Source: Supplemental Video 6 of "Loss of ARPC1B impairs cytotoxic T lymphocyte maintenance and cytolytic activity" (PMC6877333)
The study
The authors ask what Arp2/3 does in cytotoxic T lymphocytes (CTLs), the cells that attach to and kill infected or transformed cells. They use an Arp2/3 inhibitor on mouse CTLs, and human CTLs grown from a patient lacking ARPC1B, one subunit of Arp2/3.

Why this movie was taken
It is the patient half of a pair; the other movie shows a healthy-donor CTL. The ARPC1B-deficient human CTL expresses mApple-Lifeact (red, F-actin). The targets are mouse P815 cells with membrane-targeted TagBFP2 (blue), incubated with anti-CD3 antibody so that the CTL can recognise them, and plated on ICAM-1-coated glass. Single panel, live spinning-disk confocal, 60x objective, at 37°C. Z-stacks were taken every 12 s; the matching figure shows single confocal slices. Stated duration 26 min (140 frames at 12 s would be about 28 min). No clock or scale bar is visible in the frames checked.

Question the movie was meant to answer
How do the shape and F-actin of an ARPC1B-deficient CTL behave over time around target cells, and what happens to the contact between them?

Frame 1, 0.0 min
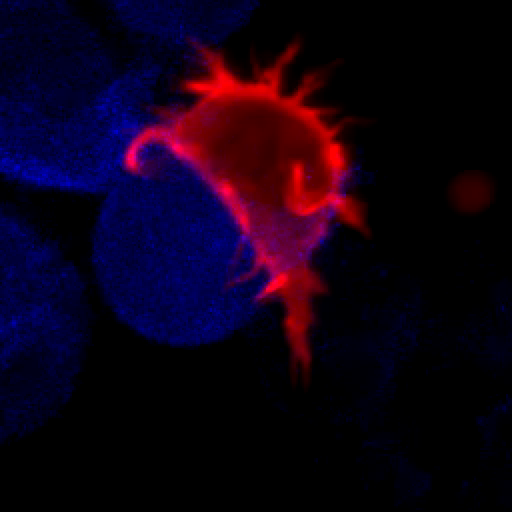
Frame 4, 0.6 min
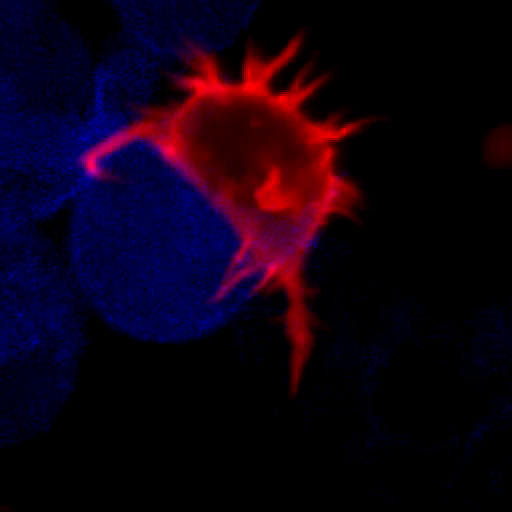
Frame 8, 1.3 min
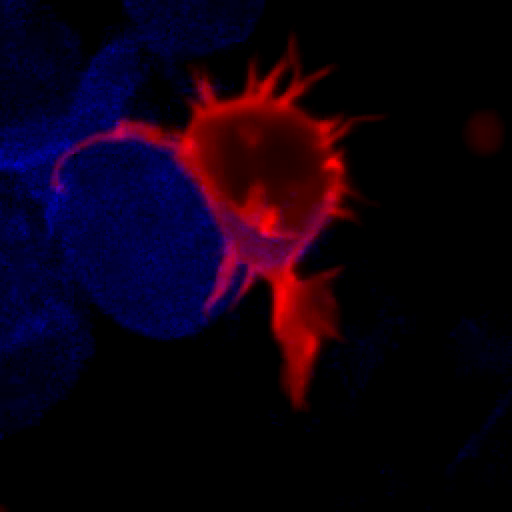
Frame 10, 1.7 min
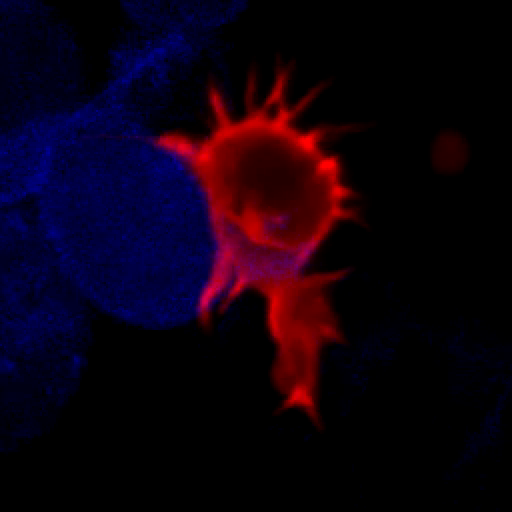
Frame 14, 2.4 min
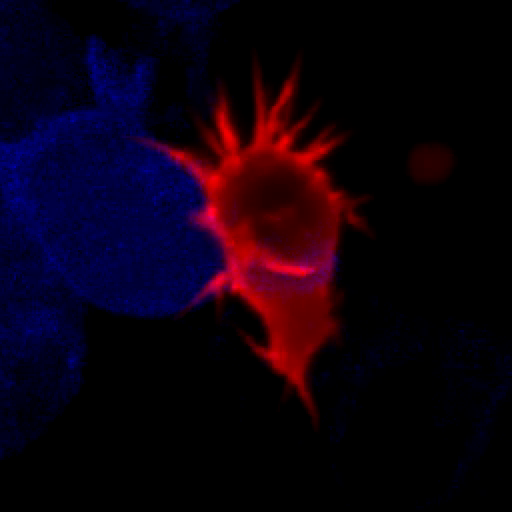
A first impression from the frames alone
The target appears to pass over or under the CTL along an extension it sent out earlier. Seen: target-membrane signal crosses the CTL's lower end from the start, emerges beyond the far flank by 5.1-5.6 min, and remains there at intervals. From 16.5 to 20.8 min the main target profile fades from its old site while signal grows beside and within the CTL outline toward the opposite shoulder. Inference: the contact is a moving one in which the target may haul itself along a leading process or be pulled by the CTL's hook. An unstable synapse could therefore reflect target motility as well as CTL weakness. Bleaching makes the final steps uncertain.

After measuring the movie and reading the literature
Target cell slides around the mutant killer cell
In one movie, a target cell that seems to drop off a mutant killer T cell has in fact moved around and partly across it, led by an arm on the far side, and is still beside the killer cell near the end.

What cannot be tested comes first. There is one ARPC1B-deficient movie, no z-stack and no label for target actin. This is one event in one movie; its cause and its link to genotype are untested.

The event itself is clear once the blue channel is viewed alone and rescaled for bleaching. From frame 1 the target has an arm across the CTL's lower end, and by frames 25-45 it wraps up the far flank. The bridge then drops out of plane at most frames from 49 to 77, though a flank patch remains, so that it is the same arm throughout is likely rather than shown. From about frame 88 a process joined to the body climbs the flank to the opposite shoulder, the body follows, and the old site empties. One connected component spans both sites in 16 of 16 frames 88-103, and in frames 91-101 even at a doubled threshold. The middle of the blue turns about 200 degrees between frames 70 and 114, front first and rear last. Old-site signal falls from 20 to 0.03 while the shoulder rises from 0.16 to 6.8, no blue enters from the top or right, and the CTL core and a neighbouring target stay put. It is one cell relocating about 22 um on a scale inferred from the figure bar, not a second target and not bleaching. It still touches the CTL outline at frame 128; after about frame 131 it is too dim to judge.

That the contact moves is therefore seen. That the target hauls itself is the better inference, since its front leads and it protrudes for minutes beforehand, but pulling by CTL filopodia remains possible. The early hook is a poor candidate: it retracts by frames 9-12, leaving a thinner process to about frame 26, on the wrong side and long before the travel. Over versus under is undecided, and a small late blue patch on the left flank is unexplained.

Three other movies, with a donor CTL or EL4 targets, show no such arm, two of them judged by eye only.

The paper says patient CTLs failed to remain attached. Its Fig. 5C shows the target at lower left at 16:00 and, barely, a blue profile at upper right at 26:00, without comment found; Supplemental Fig. 2 shows fixed conjugates only. For this movie the simple reading of detachment needs qualifying; the paper's actin and killing results are not challenged. Motile targets undoing CTL contacts are known from HIV-infected T cells. The passage around an ARPC1B-deficient CTL, process first, is a new case of that kind.

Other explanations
(1) A different P815 cell supplies the far-side signal, about 4%: against it, 16 of 16 connected frames, empty top and right borders, and old site emptying as the shoulder fills. Left open by lack of z-stacks. (2) Focus change or bleaching alone, about 3%: cannot raise the shoulder from 0.16 to 6.82 while total blue falls, and the left neighbour stays put. Focus may explain the broken bridge at frames 49-77. (3) Pull by the CTL's left-hand hook, about 5%: the thick hook retracts by frames 9-12; a thinner process remains to about frame 26, on the side opposite to the travel and at least 10 min before it. (4) Other CTL pulling (filopodia or cortex on the arm), about 30% as main drive: not excluded. (5) Red-to-blue bleed-through, about 1%: the bright CTL interior is mostly blue-free and the blue profile extends beyond it.

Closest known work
Nearest: PMC3923750 (opened in passages). Motile HIV-infected or peptide-pulsed CD4 targets in collagen escape about half of CTL engagements, pulling long tails of cytoplasm ("failed tethers"); immobilised targets are killed 2.6-fold more. Same: target motility can undo a CTL contact. Left as new: a P815 target with a process in front, moving around an ARPC1B-deficient CTL on ICAM-1 glass without visible separation. PMC6563383 (opened in passages): target-side actin and an "evasion synapse"; no circling in the passages read. PMC6877333 (source, opened). PMC4011687 and PMC5775504 (search results only): CTL kinematics and kinapses, where the lymphocyte moves.

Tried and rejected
Opening-based body tracking failed after about frame 100, and the left-neighbour tracker jumped onto the target; replaced by angular measures and direct connectivity and window measures. The first CTL centroid wandered through mask merges and was replaced by a core mask. The connected-pixel column of a check was rejected because its seed can fall on the neighbour. Angular occupancy at frames 84-106 is weaker than pixel connectivity, so the connection claim is narrowed to frames 88-103. Total blue and late area were not used as volume because of bleaching and clipping. Eight literature searches, of titles and abstracts only, gave no description of a target circling a CTL.

